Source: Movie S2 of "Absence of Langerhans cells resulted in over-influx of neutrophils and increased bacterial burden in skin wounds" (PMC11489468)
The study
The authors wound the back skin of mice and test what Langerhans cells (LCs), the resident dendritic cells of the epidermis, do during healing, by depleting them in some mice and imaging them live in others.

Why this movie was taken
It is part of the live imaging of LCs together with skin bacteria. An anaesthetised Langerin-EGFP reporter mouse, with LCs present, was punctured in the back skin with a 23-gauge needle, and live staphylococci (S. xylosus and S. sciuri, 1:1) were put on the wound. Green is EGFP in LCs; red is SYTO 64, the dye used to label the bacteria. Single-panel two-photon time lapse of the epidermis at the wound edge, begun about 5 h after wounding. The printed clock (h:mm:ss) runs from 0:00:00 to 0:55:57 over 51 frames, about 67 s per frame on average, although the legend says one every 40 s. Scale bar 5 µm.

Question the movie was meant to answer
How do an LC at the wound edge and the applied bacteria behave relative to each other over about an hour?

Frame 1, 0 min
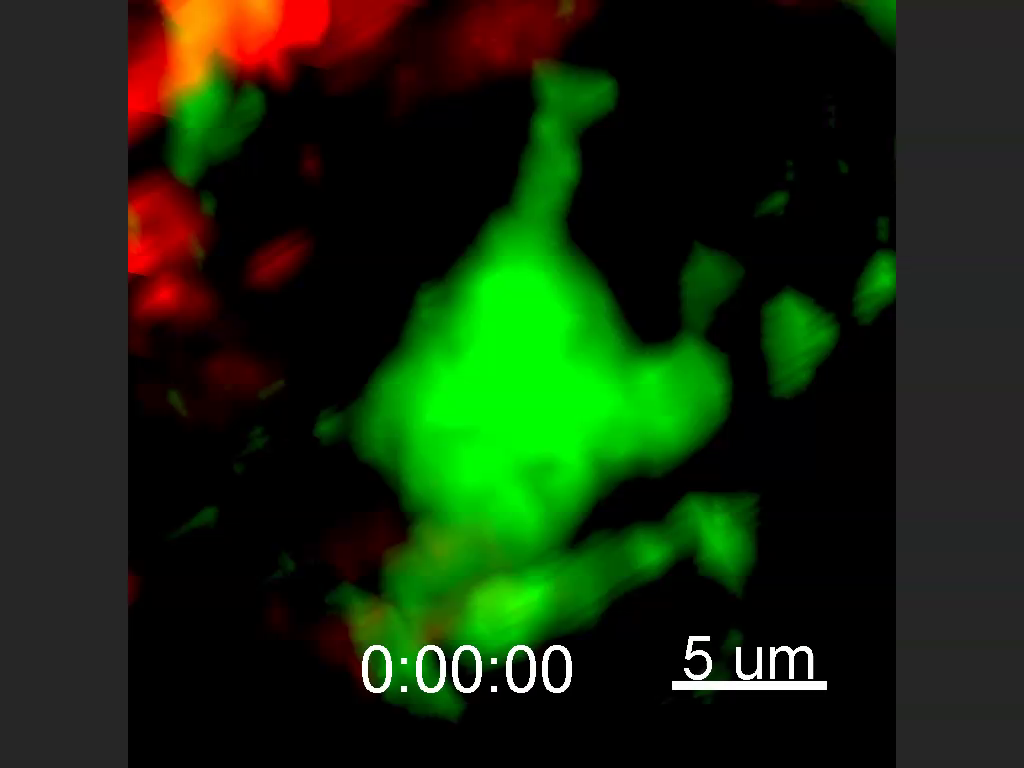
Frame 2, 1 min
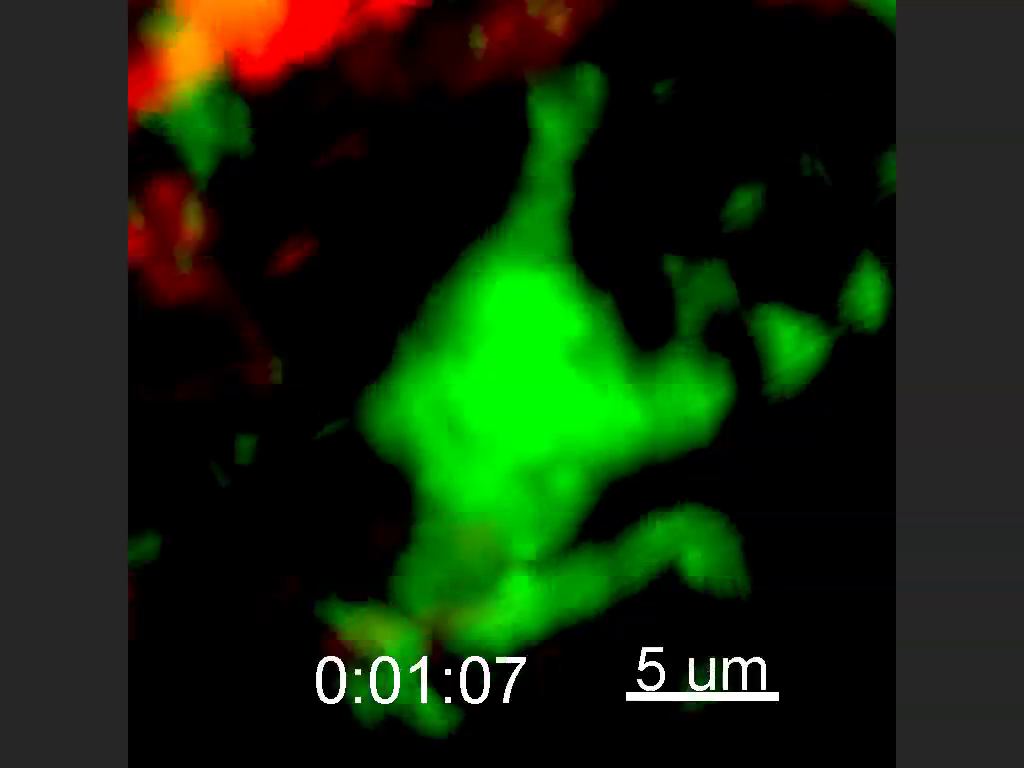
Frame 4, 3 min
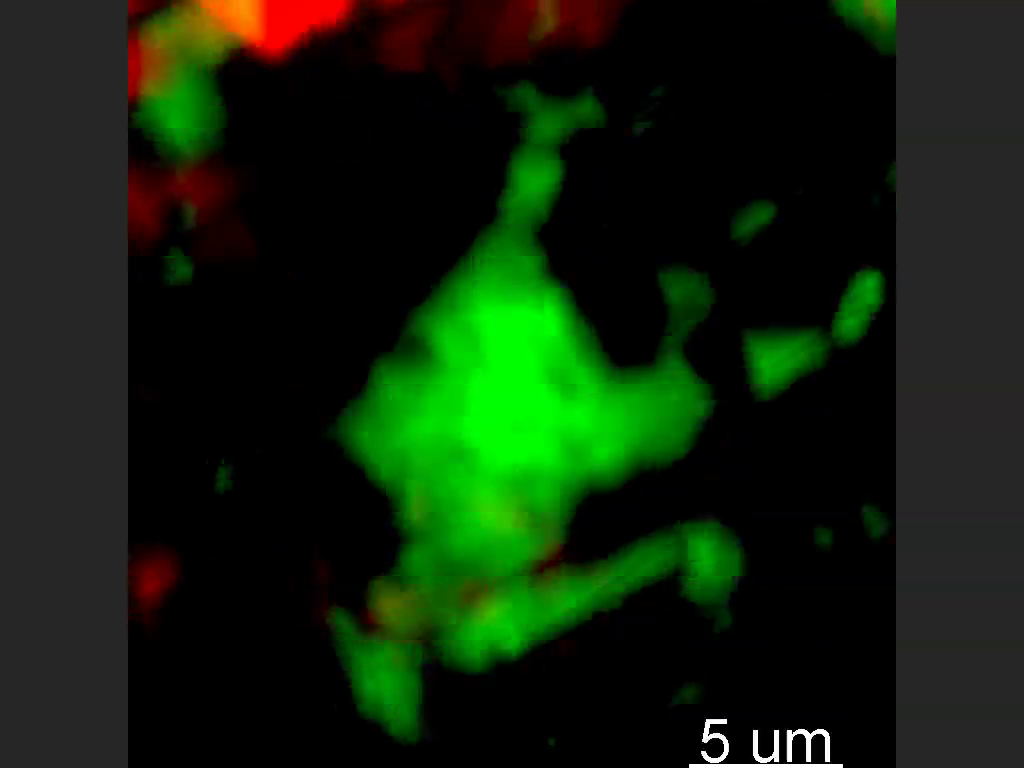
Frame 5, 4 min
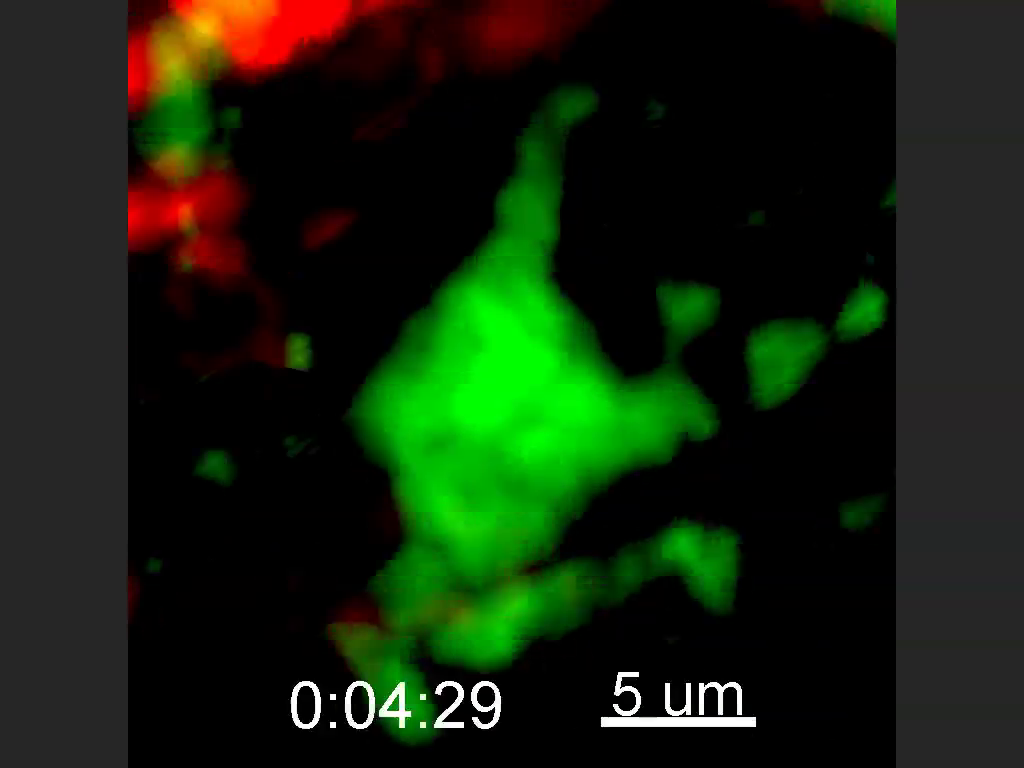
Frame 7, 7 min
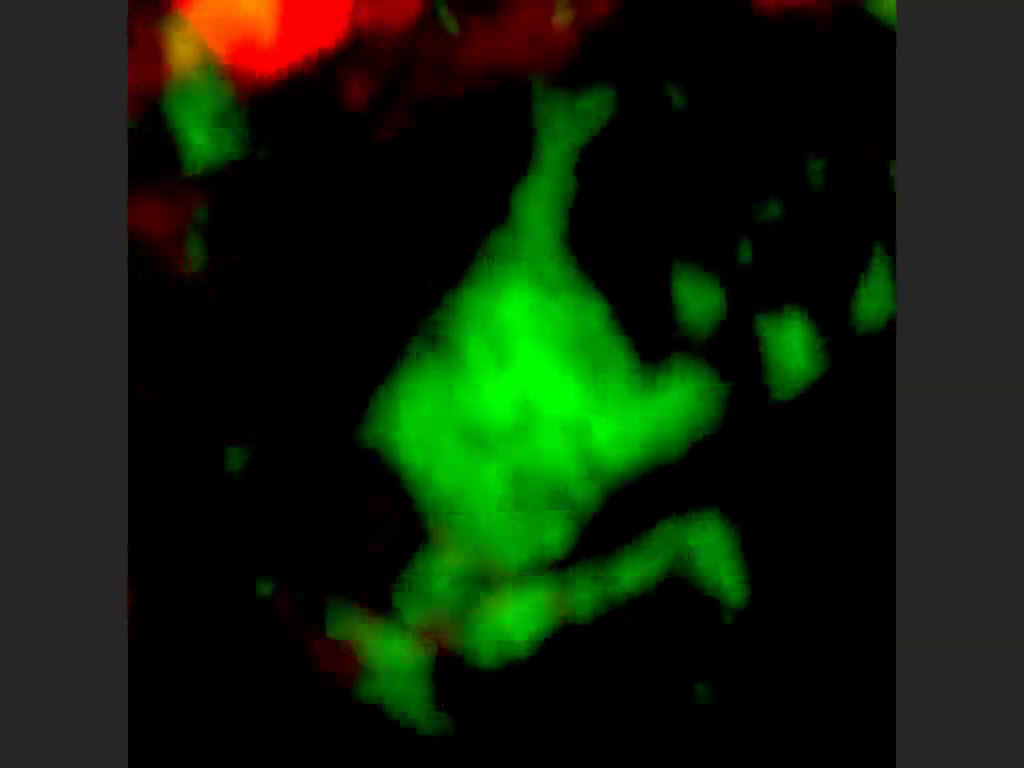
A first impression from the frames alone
Two SYTO 64 populations change in opposite directions: small scattered material fades while nucleus-sized bodies gain signal. Seen: the side material fades within about 7-11 min, the basal spots are lost after about 18-19 min and the dim band beyond the dendrite weakens. Over the same period the Langerhans cell foci and neighbouring rounded bodies brighten to saturation. A focus change or general bleaching would not easily give both trends. Inference: the fading objects may be the pre-labelled bacteria (or debris) losing dye, and the brightening ones host nuclei acting as a dye sink. Dye transfer without bacterial transfer would look like uptake. The early side material also flickers with depth, which weakens this.

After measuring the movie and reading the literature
Small red specks fade while nuclei redden
In one movie said to show a skin immune cell eating dyed bacteria, three groups of small dyed specks fade at different times while that cell and one neighbouring body fill with red in a nucleus-like pattern; loose DNA dye staining nuclei is the likelier reading, but this is untested and the specks are not shown to be where the dye came from.

The question was whether two kinds of SYTO 64 signal move in opposite directions, and whether that means dye leaving bacteria for host nuclei. The deciding tests (raw full-depth stacks, a nuclear counterstain, bacteria-free supernatant) cannot be run from these files.

The opposite movement is there, in one movie. Three of three groups of small material fade: the side within about 8 min, the basal strand at about 20 min, the band between about 20 min and the end. Side and band fade in tissue-fixed boxes that stay largely in view. Over the hour the Langerhans cell core rises from 1 to 118. Of the three other large bodies, only the lower-right one clearly gains after drift correction, from 0 to about 250. The upper-right is uncertain and the upper-left shows no net gain, so the first reader's "neighbouring bodies" narrows to one. The fading is staggered, and a tissue motion of period 5.7 frames makes the side signal vanish and return, so some loss is movement in depth.

The brightening is best read as nuclear staining. Foci appear inside the cell at about 11-14 min, keep their layout to the end (0.71-0.90 against flipped controls of 0.18 and 0.02) and fill a 6.5 by 8 um body. I see no particle enter. The lower-right body, with little EGFP, also goes from clumps to filled, though its pattern is less stable. A test for green-poor sites before reddening was inconclusive. Chromatin identity is therefore inferred.

The dye's source is not shown. The side is lost before the cell stains, and the band holds steady while the core climbs. The three fading regions start with about 2 million grey units, while the core gains over 7 million. Clipping and dye brightening on binding make this suggestive only, but a larger reservoir out of view fits better; Fig. 5G shows a red wound bed. In Fig. 5H one further cell reddens while specks outside it persist. Bleaching, depth movement and display threshold could explain the fading.

The paper calls the reddening bacterial uptake; I found no dye-only control in the passages read. The nearest known paper already notes that SYTO9 stains host nuclei in infected cultures, and dye transfer mimicking uptake is known for vesicles. What remains is a possible case in living wounded skin. The observation stands, nuclear staining is likely, and the donor claim is unsupported.

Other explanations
1. LC phagocytosis of labelled bacteria, the authors' reading (about 15% as main cause of LC reddening). For: 62-80% of basal red pixels lie on LC green, against 41-52% of the box; first foci, mostly 0.65-1.8 um, overlap the size of cocci or small clusters; the authors cite XZ/YZ views. Against: no particle is seen to travel from base to core, the layout stays fixed, and 1 body with little green also reddens.
2. Specks in view as the dye donors (about 10%). For: opposite signs. Against: timing mismatch, small starting signal, specks persisting in Fig. 5H.
3. Bleaching as main cause of fading (about 40%). For: EGFP falls with tau about 27 min over the first 30 min and dim objects meet a display floor first. Against: the band is flat for about 19 min, then falls.
4. Movement in depth plus threshold as main cause of fading (about 40%). For: 5.7-frame rhythm; side signal vanishes and returns. Against: red nuclei stay in view, and lateral exit is excluded. Depth itself cannot be tested.
5. LC damage admitting dye and losing EGFP (about 35% as contributor). For: EGFP loss, dendrites thinning from view. Against: EGFP loss precedes the red and is smooth; no viability dye.
6. Green-to-red bleed-through: rejected; red is near zero where green is saturated in frame 1.

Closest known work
Nearest: PMC5073074 (passages opened). SYTO9 for live intracellular Orientia; states it crosses membranes and also labels host nuclei, mitochondria and cytoplasmic RNA. Same: a bacterial SYTO label staining host nuclei. Differs: SYTO9 added directly to infected cultures, no time course of transfer.
PMC11489468 (passages opened): the source; same images read as phagocytosis.
PMC5699187 (passages opened): lipophilic dye transfer mimics vesicle uptake; same logic, different dye and cargo.
PMC3599614 (passages opened): SYTO 13 is toxic to neurons within 3 h of repeated imaging; bears on LC damage; no bacteria.
PMC9929858 (passages opened): SYTO RNASelect as HDL-macrophage tracer; not close. PMC6049935 (passages opened): Sytox Green as death marker; not close.
What is left as new: a possible instance in live wounded skin with SYTO 64 and staphylococci, with staggered fading of the small material. Ten searches of titles and abstracts found no report of it.

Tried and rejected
Bleed-through (rejected). Fixed boxes for base and upper-right body (misleading through drift; replaced). My first claim that both right-hand bodies redden alike (narrowed to the lower-right). Upper-left as a gaining body (fixed-box Spearman 0.53, a check, not upheld tissue-fixed). Mass balance (suggestive only). Green-poor sites before reddening (inconclusive). Isolated-dim-object tally: about 1.1-2.3 until frame 24, then mostly 0.24-0.9, one rebound to 1.4 at frame 28. S1 as a control (no red channel).

